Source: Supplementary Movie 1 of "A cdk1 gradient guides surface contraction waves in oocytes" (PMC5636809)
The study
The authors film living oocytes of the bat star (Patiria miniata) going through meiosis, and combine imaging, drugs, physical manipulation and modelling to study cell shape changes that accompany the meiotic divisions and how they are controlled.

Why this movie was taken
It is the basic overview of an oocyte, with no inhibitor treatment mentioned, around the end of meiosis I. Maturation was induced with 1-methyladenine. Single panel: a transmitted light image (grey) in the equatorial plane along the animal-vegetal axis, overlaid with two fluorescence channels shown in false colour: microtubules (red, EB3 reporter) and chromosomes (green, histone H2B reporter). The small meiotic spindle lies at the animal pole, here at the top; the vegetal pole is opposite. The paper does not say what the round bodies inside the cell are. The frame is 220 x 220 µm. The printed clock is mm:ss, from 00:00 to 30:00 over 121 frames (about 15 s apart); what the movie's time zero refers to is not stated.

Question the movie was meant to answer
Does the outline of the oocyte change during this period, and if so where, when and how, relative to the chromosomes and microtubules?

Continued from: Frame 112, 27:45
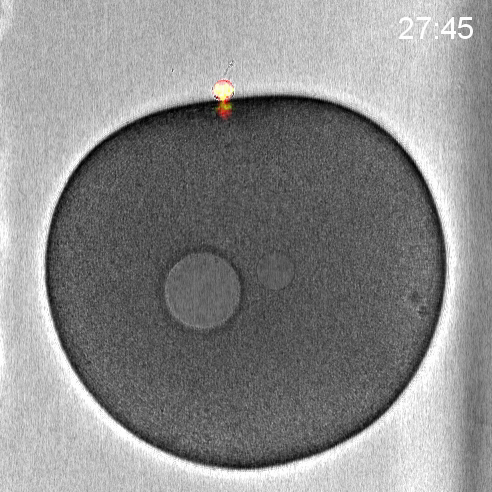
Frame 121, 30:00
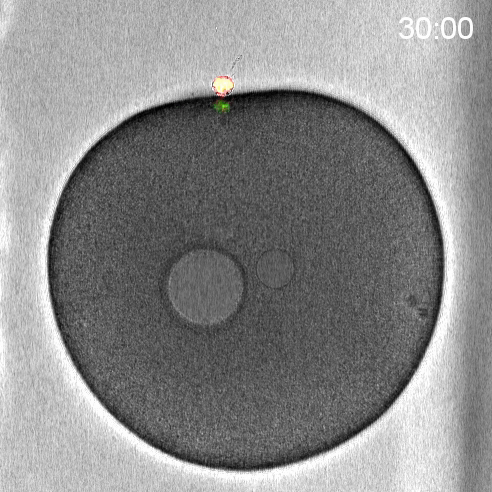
The oocyte is relaxing from its contraction wave and dismantling its meiosis I spindle, with the first polar body almost sealed off. Until about 28:30 the animal cap sinks less than 1 µm further, then it recoils outward by about 3 µm. The axis recovers from about 169 to 173 µm and the equator narrows from 179 to 177 µm, as expected when high animal tension finally fades. The large inclusions move less than 1.5 µm until 28:30, then drift back 2–3 µm with the cap, so pressure-driven flow has largely stopped. The cap beside the polar body remains flattened, so recovery is incomplete.

EB3-marked microtubules around and deep to the retained H2B-marked chromosomes fade steadily, losing more than half their signal by 29:15 and about three quarters by 30:00. The H2B signal there stays constant, so spindle disassembly is likelier than a loss of focus. A faint EB3 remnant persists at the neck, so complete separation is unproven. The two sets move from 6–7 to 9–10 µm apart, as the polar body moves outward and the sets finish separating. The retained set stays compact beneath the cortex, probably ready for a meiosis II spindle, which is not yet visible.

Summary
The bat star oocyte combines a small spindle, which marks where one chromosome set leaves, with a contractile cortex, which deforms the whole cell. From 00:00 to about 07:30 it builds a bipolar spindle from a loose cluster of microtubules and chromosomes. By 17:00 the spindle has moved to the animal cortex, turned toward end-on and shortened, while the cell stays round.

From about 17:45–18:00 the vegetal cortex draws in and cytoplasm streams animalward. The contraction stays at the vegetal pole until about 22:30, then travels: it elongates the cell by 23:45, reaches the equator by 24:30 as the vegetal side re-expands, and lies on the animal half by 25:30. The flow reverses at about 24:00–24:30, probably as the vegetal side relaxes. A bud forms around the spindle by 26:00, receives one chromosome set at 27:00 and narrows to a neck by 27:45. After 28:30 the cell partly relaxes and the EB3 signal fades. Falling Cdk1 activity, acting through Rho and actomyosin, probably drives the wave. None is labelled here, but in the study's companion movies active RhoA sweeps the cortex from vegetal to animal pole and cyclin B stays highest on the animal side.

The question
Yes: the outline changes as a vegetal-to-animal contraction wave lasting about 10 minutes. The oocyte is round at 17:00, flattened at 21:45, elongated and peaked at 25:00–25:30, and flattened beside its polar body at 30:00. The wave starts far from the spindle, with chromosomes still clustered at mid-spindle. They tighten into a plate while it runs, tightest around 23:45. Two rows are hinted at by 26:30 and clear by 26:45, after the wave reaches the animal half.

The movie answers where and when clearly, although limited resolution could hide early anaphase, and the whole cell slides more than 20 µm animalward and back. It answers how only partly: shape and flow imply travelling tension, but show neither its molecular source nor whether the spindle is needed.

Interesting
1. The largest inclusion travels about 48 µm animalward, some 27 µm of it relative to the cell's centre, then returns within about 3 µm of where it was in the cell. In a flow study of this species, particles also end near where they began, because the second half of the wave undoes the first, so little is mixed (PMC6264906). I am confident of the return here, less so of any function. Tracking injected tracers of several sizes in three dimensions would test whether smaller components are moved.

2. The bud forms by 26:00, about a minute before it receives chromosomes. The outer spindle pole or the local cortex, rather than arriving chromatin, could specify it. Wave pressure is calculated to be far too weak, polar bodies still form when myosin II is blocked, and actin accumulates at the site (PMC6264906), so local actin polymerisation is the likelier force. The order is fairly certain, the cause in this cell is not. Imaging actin while displacing the spindle or removing its microtubules would help.

3. The spindle shortens from about 22 to 18–19 µm between 11:15 and 17:00, before visible anaphase, and never lengthens much in anaphase. Tilting out of focus could mimic part of this, but starfish meiosis I spindles do shorten toward telophase, with Mos–MAPK suppressing astral and interpolar microtubules and pole separation (PMC12542822), so my confidence is moderate. Fast three-dimensional imaging of the poles, with and without Mos–MAPK inhibition, would separate the explanations.

